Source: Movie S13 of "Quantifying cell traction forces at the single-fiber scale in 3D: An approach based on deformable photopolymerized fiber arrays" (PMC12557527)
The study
The authors use two-photon polymerization to print arrays of suspended, fibronectin-coated fibers that cells can bend. They segment each fluorescent fiber in 3D, measure its deflection from the straight line between its anchored ends, and compute the force with a finite element model. Only forces across a fiber are computed, not forces along it.

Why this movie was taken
It is one of several macrophage movies testing the method on immune cells. One mouse Lifeact-GFP macrophage (blue) is on soft fibers (exposure 600 µs, stiffness 1.8 nN/µm, length 160 µm, lateral spacing 5 µm; labelled "1 layer"). These are computed maps, not raw images. Left: fiber deflection (color bar 0 to 4.5 µm). Right: force density (0 to 0.75 nN/µm). The caption lists a maximum projection, top view and side view for each map; individual views are not labelled. Bottom: contractility (summed force, nN) against time. Total 130 min; about 43 distinct frames, so roughly 3 min apart (inferred). No scale bar.

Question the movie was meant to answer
Can the method measure a macrophage's forces on soft fibers, and where and how do they vary over time?

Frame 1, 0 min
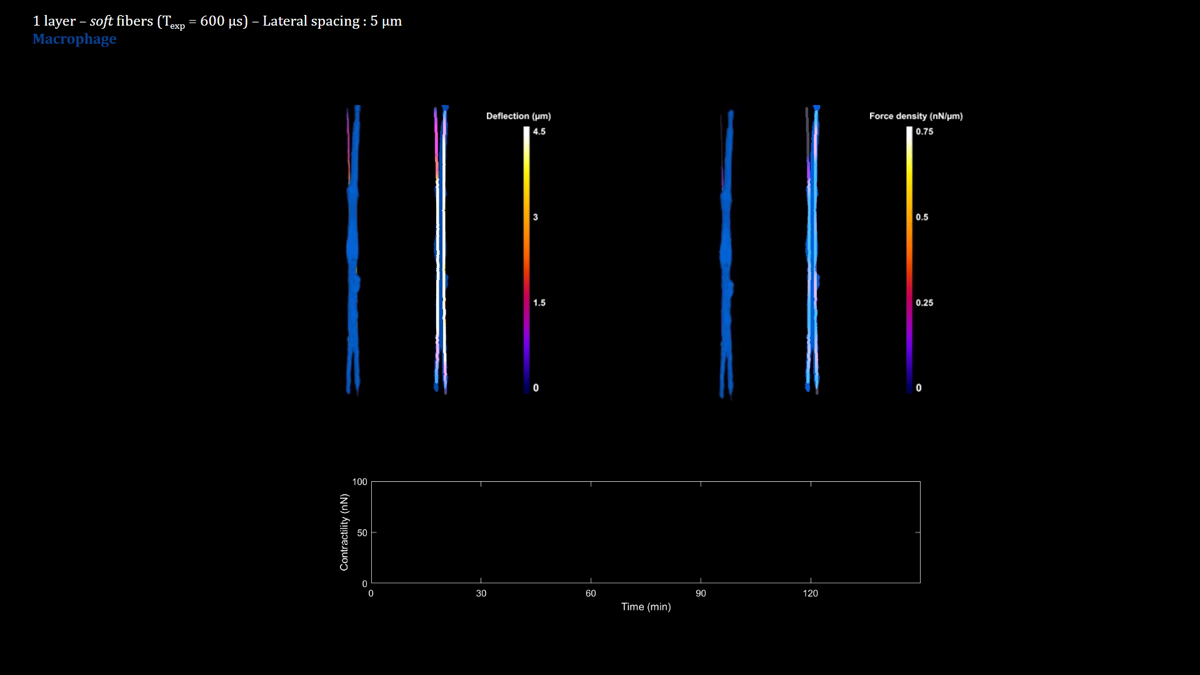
A single macrophage is strung along two neighbouring soft fibers, gripping both and already bending them before any contractility value is plotted. Lifeact-GFP labels its F-actin. In macrophages generally, actin polymerization extends protrusions, myosin II tensions the actin network, and integrins can link that network to fibronectin. Here the cell visibly draws the fibers together: 5 µm apart at their bare end, they lie only about 3.3 µm apart under its middle. Deflection there exceeds about 2.6 µm on both fibers, far more than this approach, so most of the bending is probably vertical. Sideways pull below therefore means any force across a fiber, horizontal or vertical; tension along it goes uncounted.

The cell spans almost the whole 160 µm, with a thick central body, probably holding the nucleus. At one end it forks into two arms that nearly reach the fibers' anchored ends; at the other, a single arm reaches the end of one fiber and leaves its neighbour bare. That bare stretch bends progressively toward the cell while its force density stays near zero until close to the cell edge, as expected for a fiber tilted by a load applied farther along. Whether the load is steady cannot yet be told.

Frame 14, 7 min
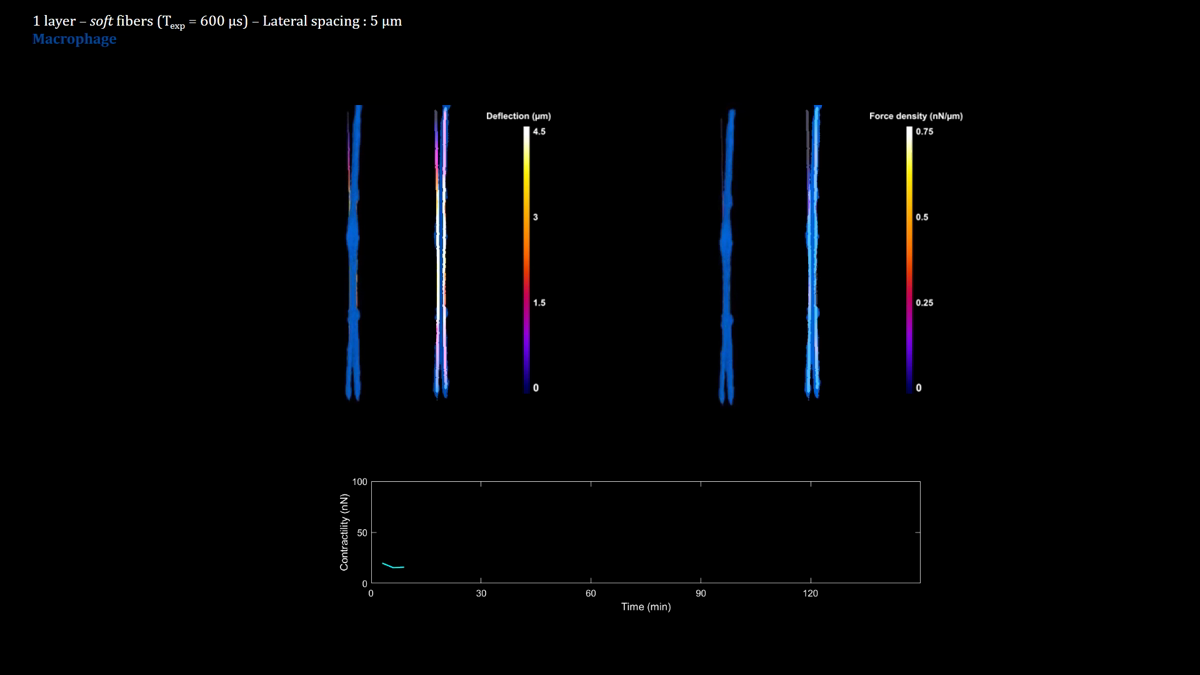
The macrophage eases its sideways pull slightly while shifting its grip: summed force falls from about 20 to 15-16 nN between the first two plotted points, then holds to about 9 min on the plot's clock. The cell has not let go, because both fibers stay strongly bent and drawn together under it.

Where the neighbouring fiber was already bare, the cell edge draws back toward the cell body and exposes more fiber. The bare stretch bends more at 4 min, then ends less deflected than at the start, and the other fiber's deflection also drops in places along the cell. At the opposite end, both forked arms lengthen by a few micrometres and reach the fibers' anchored ends, where little suspended fiber remains ahead of them. Contacts so close to the anchors can hold the cell while bending the fibers little. A bulge on the cell's side also lies nearer the fork, perhaps cytoplasm or actin being redistributed.

Loss of integrin contacts at the retreating edge, with actin polymerization driving the arms, would fit. Lower myosin tension, or pulling redirected along the fibers, could equally reduce the measured force.

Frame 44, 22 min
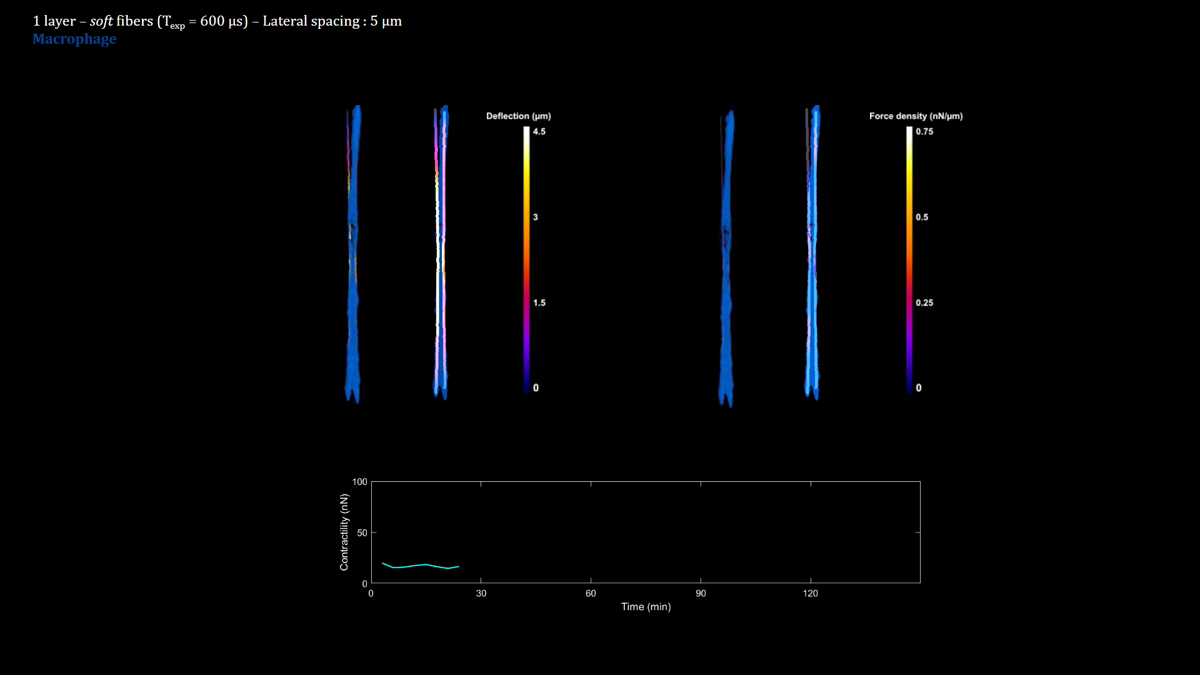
The macrophage keeps a nearly constant summed pull while it rearranges its actin internally and lets one fiber relax. Summed force rises from about 16 to 18 nN, dips to about 15 nN and recovers to about 17 nN by 24 min on the plot's clock, so the initial drop did not begin a steady release.

Inside the thick central body, a gap opens in the Lifeact signal from about 14 min, is widest near 19 min, and partly closes. The neighbouring fiber stays strongly bent there, but the single arm's fiber falls to about 2 µm by 19 min, and force density rises on the neighbour beside the gap. The fibers stay about 3 µm apart, so the cell keeps them drawn together. The gap could be an F-actin-poor nucleus or vacuole, or a true opening between two strands of cell; these maps cannot separate them. Meanwhile the cell fills in the cleft between its forked arms, probably through actin-rich cytoplasm spreading between the fibers.

The edge beside the bare stretch stops retreating, and fiber deflection near it partly recovers. This argues for local remodelling over sustained release so far.

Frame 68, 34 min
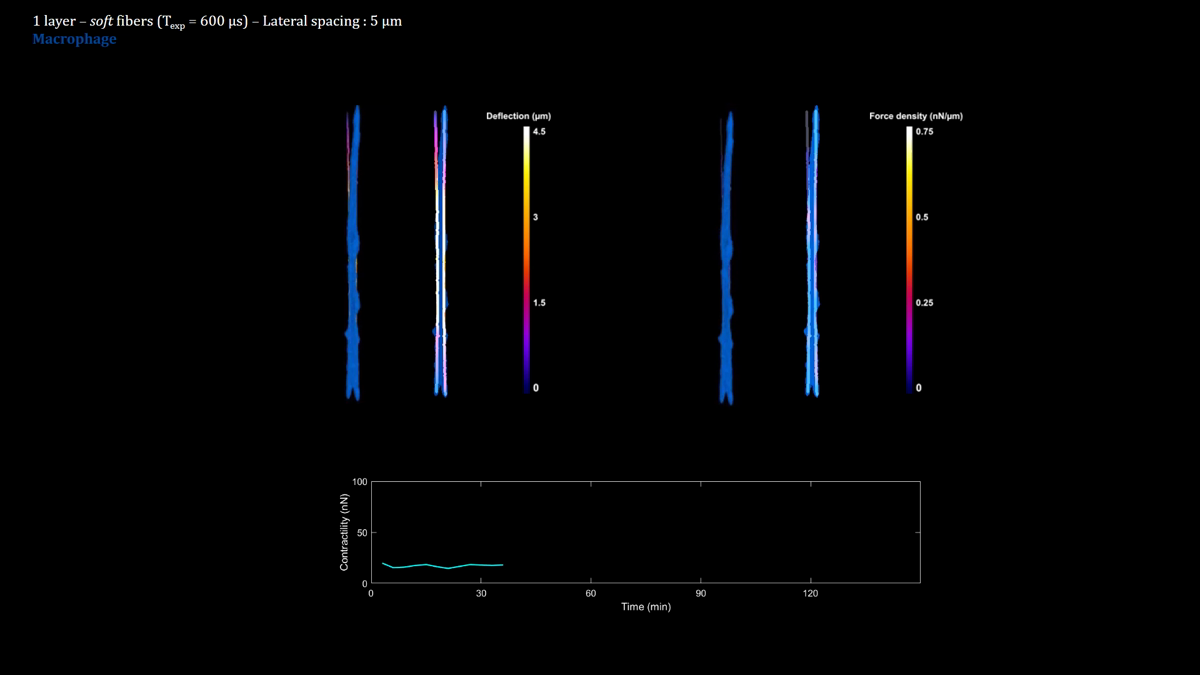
The macrophage closes the gap in its body, sends out small side protrusions and shifts its pull among contacts. Summed force rises from about 17 to 18-19 nN by 27 min on the plot's clock, then stays near 18 nN to 36 min. The plotted values match an average over about three successive maps, so this steadiness hides faster swings: force density is high along the single arm at 26 min, beside the gap and near the fork at 28 min, low along most of the cell at about 32 min, and partly restored and spread out by 34 min.

The gap breaks into several small holes by 26 min, is nearly gone at 32 min and has closed by 34 min, while the bulge around it persists. A transient opening or a vacuole would fit; an actin-poor nucleus whose overlying cortex thins and refills is not excluded. A flap grows beside the closing gap, then bulges appear on both flanks, some persisting nearer the fork. These are probably actin-driven ruffles, though blebs are possible.

Deflection of the fiber carrying the single arm rises again under the central body. With both ends almost stationary, the cell appears to redistribute its pull while staying anchored.

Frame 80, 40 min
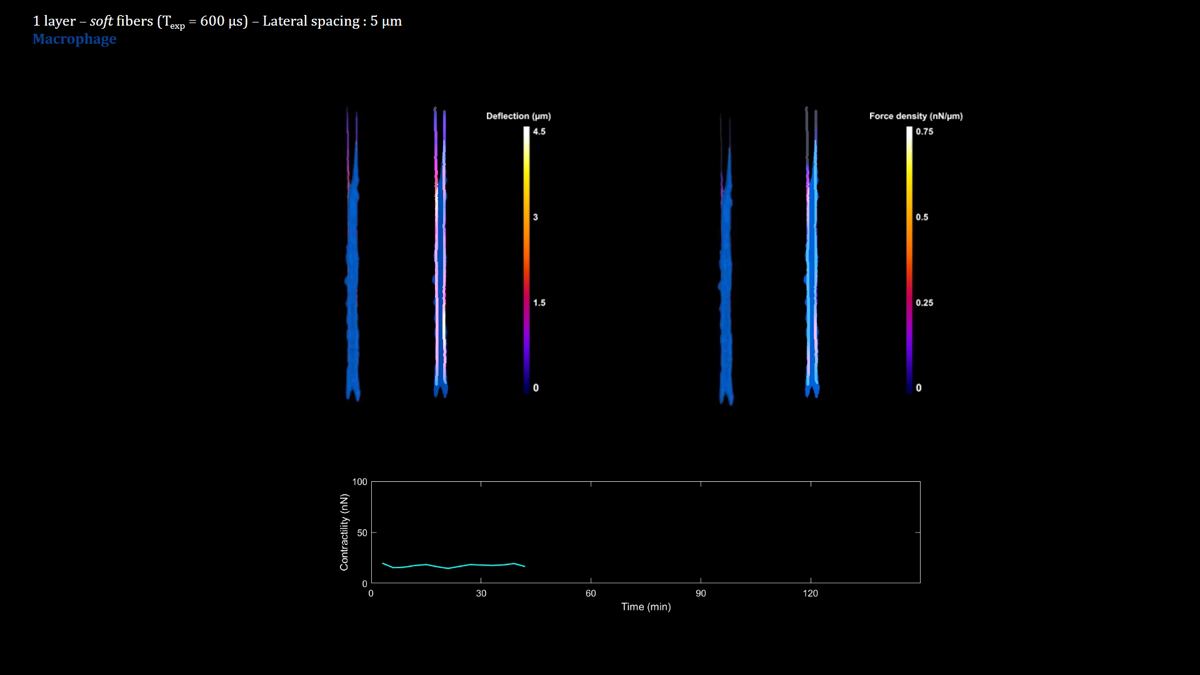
The macrophage now lets go at one end: its single arm thins by 37 min, then its tip retracts about 20 µm by 40 min, leaving a taper and newly bare fiber. The retracting arm behaves like a trailing rear, but the fork already sits at the fibers' anchored ends and has little fiber left to advance on, so its stillness cannot show whether the cell is trying to move that way.

Summed force rises from about 18 to 19-20 nN by 39 min on the plot's clock, then falls to 16-17 nN. At 37 min force density also appears raised along the thinning arm, although less overlying cell signal could exaggerate this. Tension overcoming weakening integrin contacts would fit, as would programmed adhesion disassembly followed by myosin-driven retraction.

Much of the load survives by moving to the remaining contacts: force concentrates where the cell meets the neighbouring fiber and toward the fork. The pinch between the fibers nevertheless loosens, from about 3.4 to 3.8 µm apart at its narrowest. Deflection falls under the central body and along the already bare stretch, but remains high nearer the fork on the arm's fiber.

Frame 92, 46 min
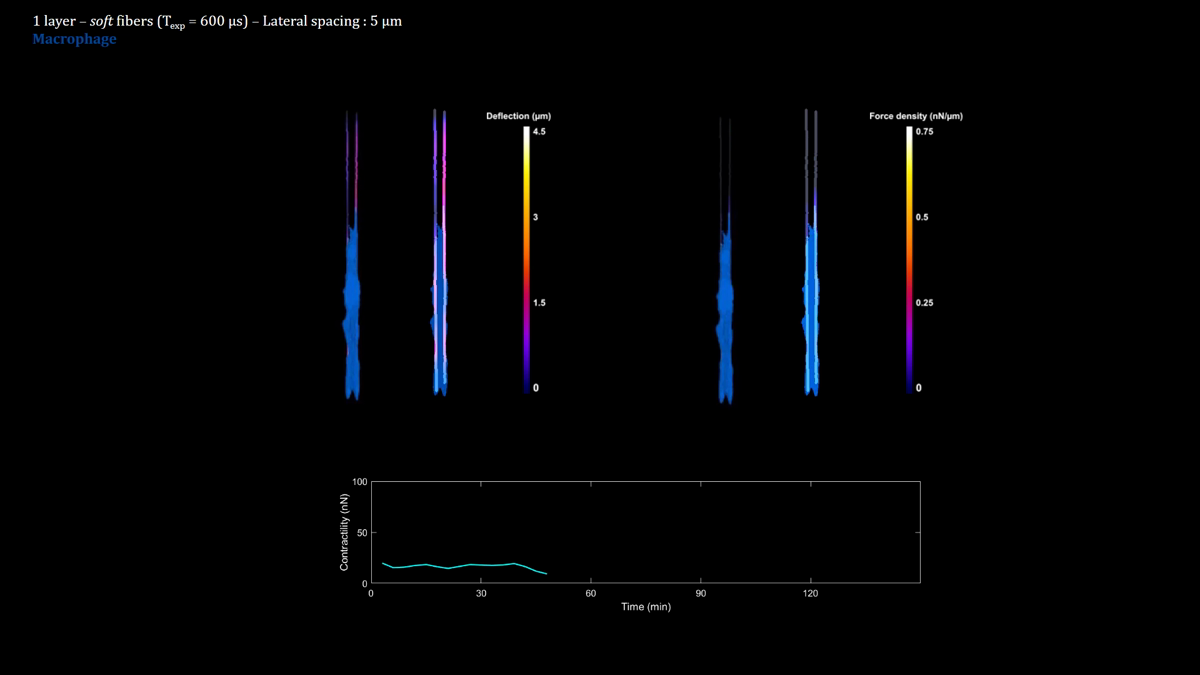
The macrophage keeps retracting from the same end and now loses much of its sideways pull, so the transfer of load noted at 40 min was only temporary. Summed force falls from 16-17 to about 9-10 nN by 48 min on the plot's clock, the lowest so far. The fibers confirm it independently: their pinch almost disappears, and by 46 min they lie close to their original 5 µm apart.

The tapered arm and the cell edge on the neighbouring fiber both draw back steadily, and the cell shortens from about 140 to 105 µm. Its thick body swells and slides toward the fork at roughly 3-4 µm/min, probably carrying the nucleus and retracted cytoplasm. Beside it the fibers bow slightly apart, to about 5.5 µm, so the body probably wedges them outward as it passes; outward force of this kind would also count in the total. The force concentration at the neighbouring fiber's edge disappears by 43 min; one near the fork lingers, then fades by 46 min.

Force falls proportionally more than length, suggesting that the remaining contacts also pull less. Weaker adhesion or lower myosin tension could explain this, as could contraction redirected along the fibers, which goes unmeasured.

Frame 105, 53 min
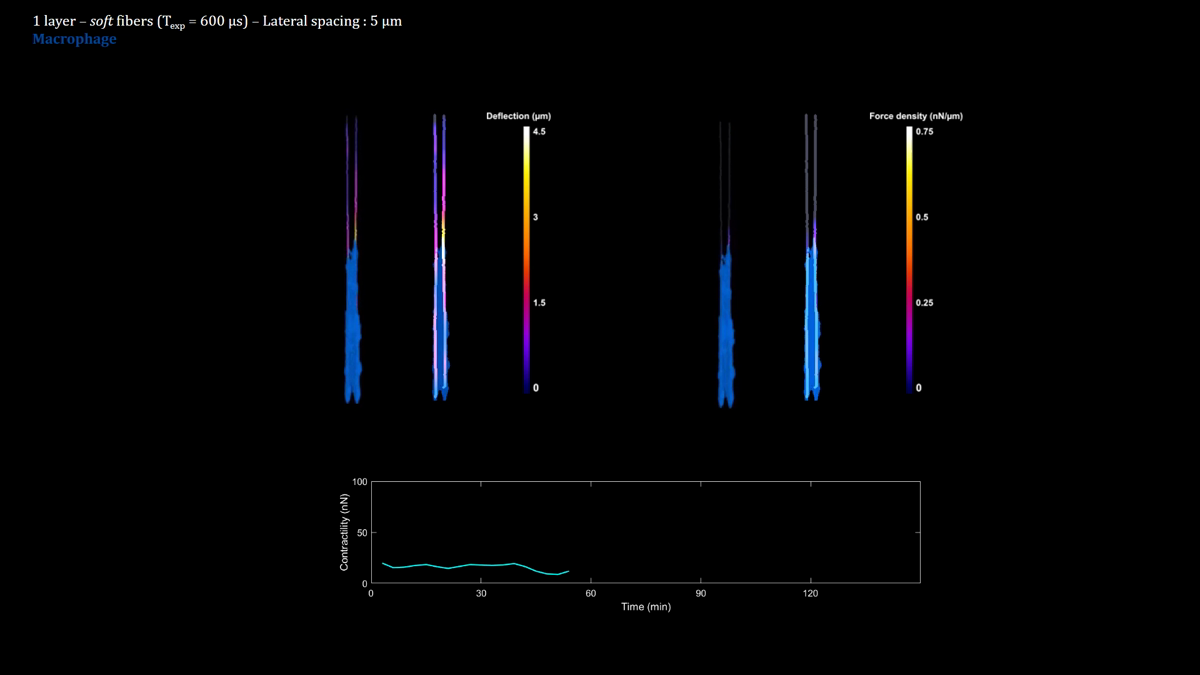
The macrophage stops losing force and begins to pull again, even though the same end keeps retracting. Summed force bottoms out near 9 nN at 51 min on the plot's clock, then rises to about 12 nN by 54 min. A shorter cell is therefore not always a weaker one, which argues against contact loss alone setting the total.

The thick body keeps travelling toward the fork, about 20 µm since 46 min, and the slightly spread fibers move with it, again as if it wedges them apart to about 5.7 µm. The remaining arm shortens steadily and blunts, while the edge on the neighbouring fiber draws back until about 50 min and then slows. The body thus advances behind a fork that has no suspended fiber left to extend along, like the rear half of a migration cycle.

Near the retracting end the fibers do the opposite: by 53 min they are drawn back to about 4 µm apart, the arm's fiber is bent to roughly 3 µm or more just beyond the cell edge, and force density rises modestly there. Renewed myosin tension on contacts still held at that end would fit; retraction turning lengthwise pull sideways is another possibility.

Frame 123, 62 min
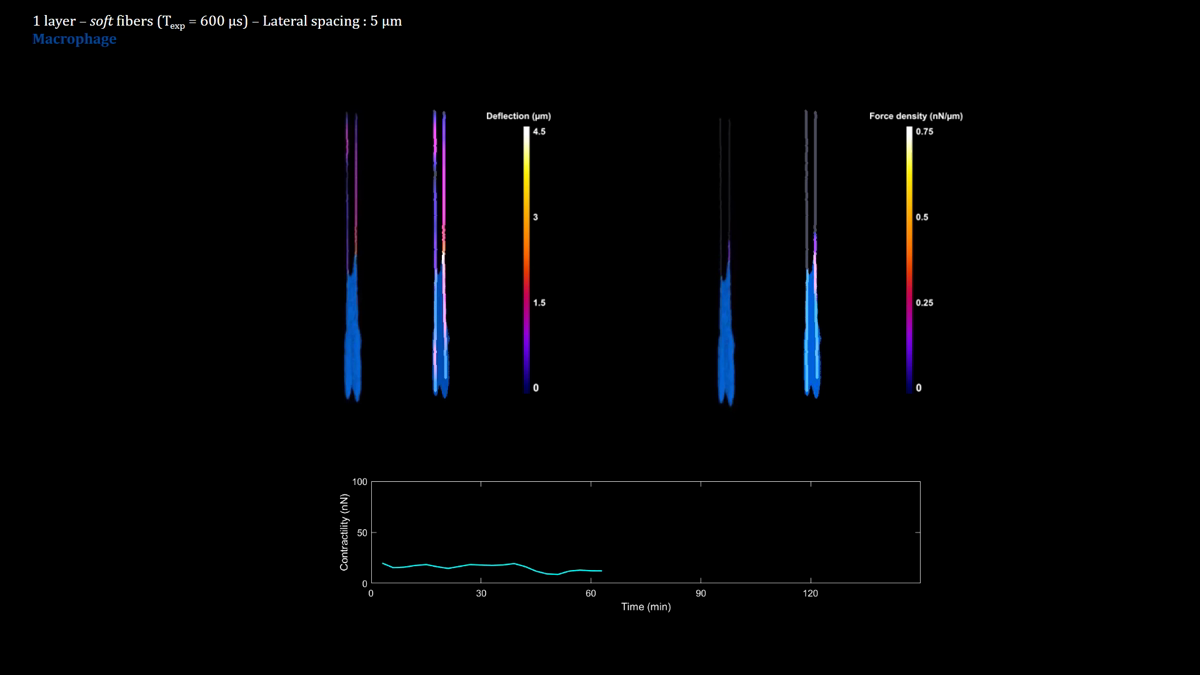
The macrophage holds its partly recovered pull at about 12-13 nN while it keeps shortening from the same end and moves the load between contacts. At 56 min both fibers are bent strongly just beyond the retracting end, and force density rises along both flanks of the cell. By 59 min the stronger pull lies in the wider body toward the fork, and by 62 min it concentrates on the remaining arm.

The edge on the neighbouring fiber draws back farther than the arm tip, so the arm again stands out as a taper. That fiber's bare stretch, strongly bent at 56 min, relaxes near the cell. Loss or weakening of contacts on this side, with the arm's surviving adhesions bearing more load, would fit; local changes in myosin tension could do the same.

The thick body comes to rest against the fork end as the retracting side narrows, so the cell, now about 80 µm long, has packed itself into the half of the fibers next to the anchors. There the fibers are spread to nearly 6 µm, while they are still drawn together near the retracting end. The cell thus probably wedges them apart with its bulk and pulls them inward through its arms at the same time.

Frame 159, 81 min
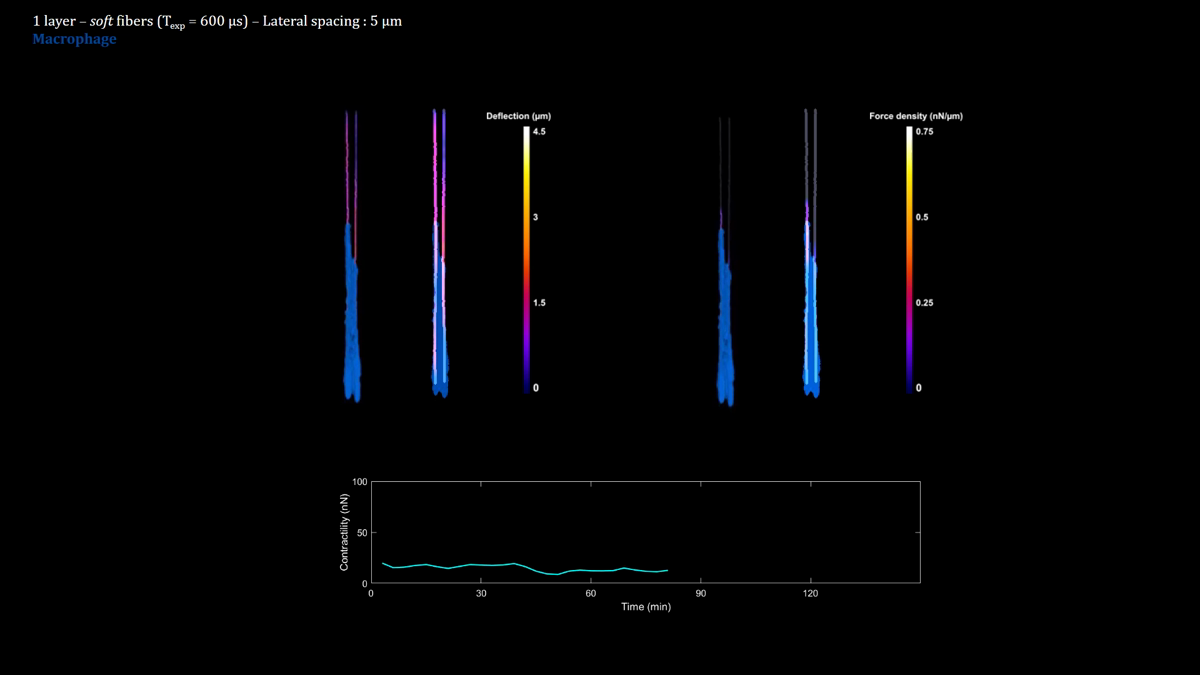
The macrophage stops shortening at about 75 µm, less than half its starting length, and pushes out again from the end it had been withdrawing, now along the neighbouring fiber. The old arm first blunts. By 71 min a small bulge, probably an actin-rich ruffle, sits at the cell edge on the neighbouring fiber. From there a new arm grows in two bursts: about 13 µm by 74 min, little more by 77 min, then about 12 µm by 81 min. The fork and the wide body beside it stay put, so the cell reverses its direction of extension from a body parked at the anchors.

Summed force peaks near 15 nN at 69 min on the plot's clock, slips to 11-12 nN by 78 min as the arm grows, then reaches 12-13 nN. Force density is low along the new arm at 77 min but concentrates near its tip by 81 min. Actin polymerization extending the arm first, with new integrin contacts then loaded by myosin, would fit this order.

The neighbour's bare stretch, almost straight at 71 min, bends to 1-2 µm as the new arm starts at 74 min and stays bent. The old arm's fiber is bent most at 74 min and has relaxed by 81 min: load is changing fibers.

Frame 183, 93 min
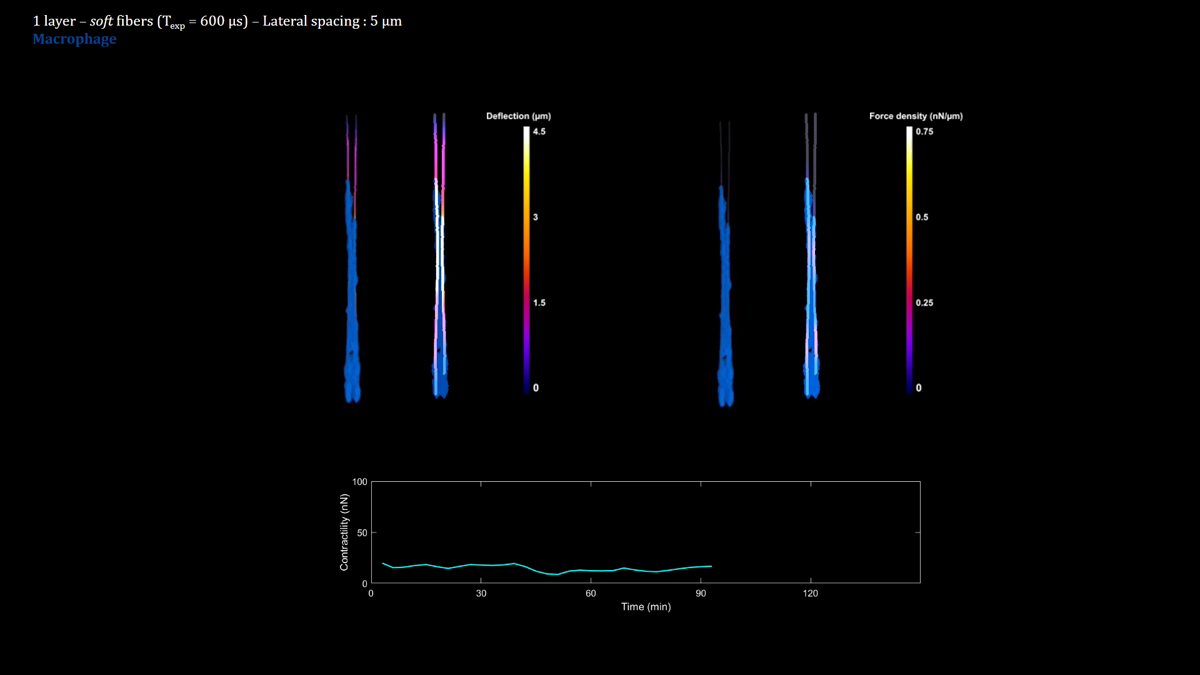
The macrophage re-extends along both fibers and rebuilds its sideways pull, nearly restoring its force from before the 40 min retraction. The new arm advances fastest until about 85 min and then slows, while the cell edge on the old arm's fiber also moves out. With the fork still fixed, the cell lengthens by roughly a quarter and its middle narrows, probably as cytoplasm spreads into the arms.

Summed force climbs steadily from about 13 to 17 nN by 93 min on the plot's clock. The force concentration at the new tip is gone by 85 min; by 91 min force density is raised well behind the leading edges and nearer the fork, on both fibers. Actin polymerization at the front, with contacts behind it maturing and transmitting myosin tension, would fit.

The old arm's fiber bends to about 3 µm or more beyond the cell at 87 min, then partly relaxes, so the 81 min load shift was temporary. Small holes reopen in the body, again without loss of force.

